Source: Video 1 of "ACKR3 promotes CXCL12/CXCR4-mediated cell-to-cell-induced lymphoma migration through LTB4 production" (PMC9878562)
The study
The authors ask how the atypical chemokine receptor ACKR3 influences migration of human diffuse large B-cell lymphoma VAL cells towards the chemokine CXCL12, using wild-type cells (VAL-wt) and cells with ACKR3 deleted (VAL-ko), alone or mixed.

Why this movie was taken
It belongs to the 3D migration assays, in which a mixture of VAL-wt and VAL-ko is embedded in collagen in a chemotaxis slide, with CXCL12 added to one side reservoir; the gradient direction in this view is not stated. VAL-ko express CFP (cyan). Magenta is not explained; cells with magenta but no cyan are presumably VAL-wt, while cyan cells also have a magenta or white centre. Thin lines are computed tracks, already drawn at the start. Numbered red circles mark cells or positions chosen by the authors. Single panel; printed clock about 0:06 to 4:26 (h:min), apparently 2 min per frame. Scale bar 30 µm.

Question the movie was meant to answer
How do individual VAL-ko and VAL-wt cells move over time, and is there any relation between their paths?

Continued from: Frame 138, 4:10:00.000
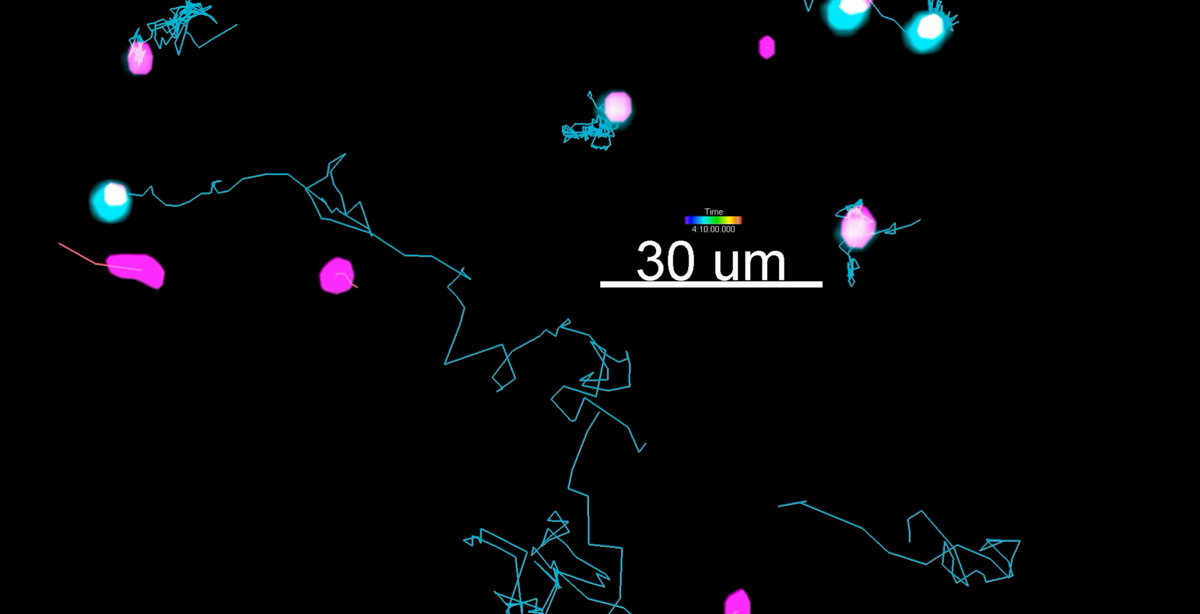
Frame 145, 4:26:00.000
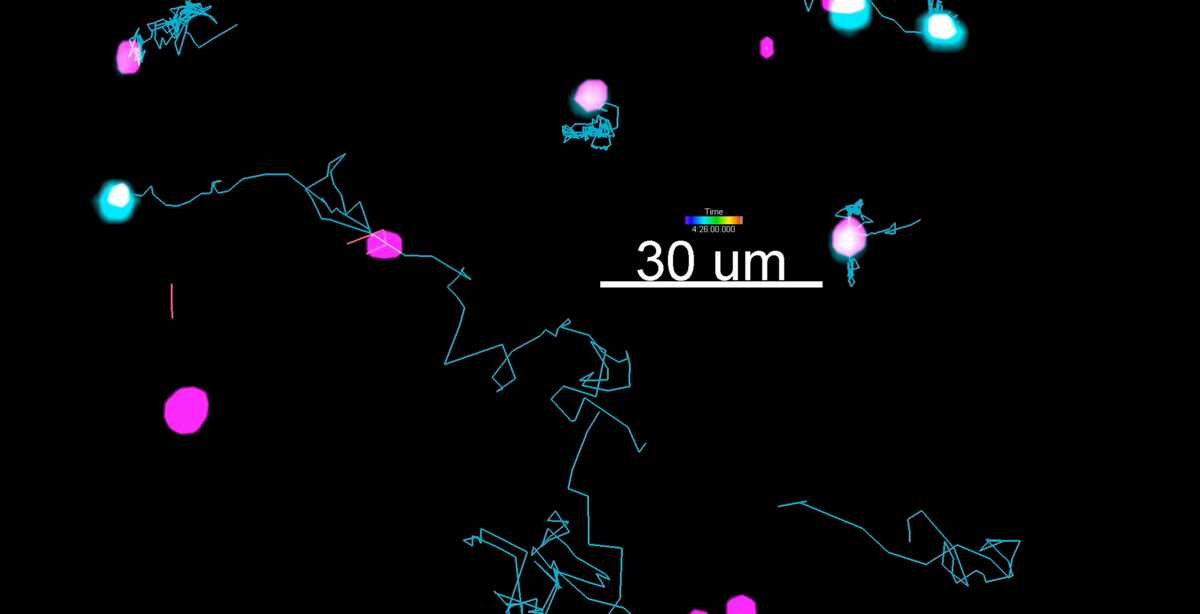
VAL-ko cell 3 arrests at the place the VAL-wt cells vacated. From 4:10 it shifts only about 0.1–0.2 µm per two minutes, rounded, some 5–6 µm from cell 1's starting point; most other VAL-ko cells still in view jitter more than that. It has probably lost its actin front altogether, or is lodged in a tight collagen pore; whether the place itself stops it cannot be told.

Presumed VAL-wt cell 2 meanwhile returns to ground that cell 3 crossed much earlier, but it does not follow cell 3. Cell 2 jitters until 4:16, then crawls about 6–7 µm by 4:20, lying stretched roughly along the old path, and is compact and almost still by 4:26. Their gap widens from about 32 to 37 µm. Repeated use of this stretch could reflect an open collagen passage, a residual cue or chance.

The other presumed VAL-wt cell near cell 3 wanders until 4:20. Its trail then breaks, but a matching cell about 11 µm farther on by 4:22 is probably the same one after a fast run; it then slows, about 30 µm from cell 3.

Over the whole movie, both genotypes alternate runs and pauses. Close following is never sustained, but one place is used in turn by cell 1, cell 2 and then VAL-ko cell 3; this one field cannot assign that to ACKR3 or CXCL12.

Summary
Lymphoma B cells crawl in an amoeboid way through collagen, probably by alternately building and losing a front of actin and a contractile rear. CXCL12 normally steers this through CXCR4, while ACKR3 scavenges CXCL12. VAL-wt cell 1 ran about 20 µm and was out of view by 0:14. VAL-wt cell 2 ran, reversed (0:32–0:36), came within about 4 µm of cell 1's starting place at 1:02, and stayed within about 6 µm of it from 1:20 to 2:36 before leaving. VAL-ko cell 3 broke out of local wandering at about 0:50, peaked near 6 µm/min around 1:04, then travelled roughly 80 µm net in bursts and detours. It reached the same place at about 4:04 and from 4:10 was almost motionless, 5–6 µm from where cell 1 began. On the way it met a VAL-wt neighbour (1:40–1:50), was brushed by a fast one (3:28) and crossed paths with cell 2 (3:32–3:44); no pair stayed together. Most other VAL-ko cells wandered within a few micrometres, while several presumed VAL-wt cells ran through and some stayed nearly still.

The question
The movie shows a relation in space but not its cause. One place is used in turn by cell 1, then by cell 2 and finally by VAL-ko cell 3; the authors' legend likewise describes cells 2 and 3 migrating to a position where VAL-wt cell 1 was located and left. It is not pursuit: cell 2 first arrives about 45 minutes after cell 1 leaves, cell 3 nearly four hours after, both by routes other than cell 1's, and close following never persists. Nor is it clearly genotype-specific, since a VAL-wt cell reaches the place first, cell 2 is on cell 3's old path at 3:50 and 4:26, and the legend of another movie of the study describes VAL-wt cells moving to a position where a VAL-wt cell was located. Only about 4% of this field lies within 6 µm of both cells' paths, so the coincidence is notable, but the circled cells were chosen by the authors. One field, with no stated gradient direction or single-genotype control, cannot assign this to ACKR3.

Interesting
First, motility is very uneven within each genotype: cell 3 travelled far while other VAL-ko cells stayed local, and a presumed VAL-wt cell at the lower edge barely moved. Different CXCR4 levels are a less likely cause, because VAL cells carried similar surface CXCR4 in earlier work; only about 15% carried surface ACKR3 in culture, which could diversify VAL-wt but not VAL-ko cells [PMC5689594]. Switching between motile states or local collagen remain possible. I am confident of the variability, not its cause. Test by tracking many cells with ACKR3 and actin reporters.

Second, cells of both genotypes settle in or reuse the same ground, sometimes crossing it in opposite directions (3:44–3:50). An open collagen passage or pocket could explain this without a one-way trail; a lasting soluble or matrix-bound cue is the alternative. Confidence is low to moderate. Test by imaging the fibres, blocking matrix proteases or CXCR4, and comparing revisits with randomised tracks.

Third, a VAL-wt cell touches a slow VAL-ko cell at 3:06, overlaps it at 3:08 and emerges beyond it by 3:10, still running; what is very probably the same cell then overlaps cell 3 at 3:28 and is past it by 3:30. Contact does not seem to hold or repel these cells, or they passed at different depths. I am confident of the passages, not of physical contact. Test with fast, deep z-stacks and membrane labels.

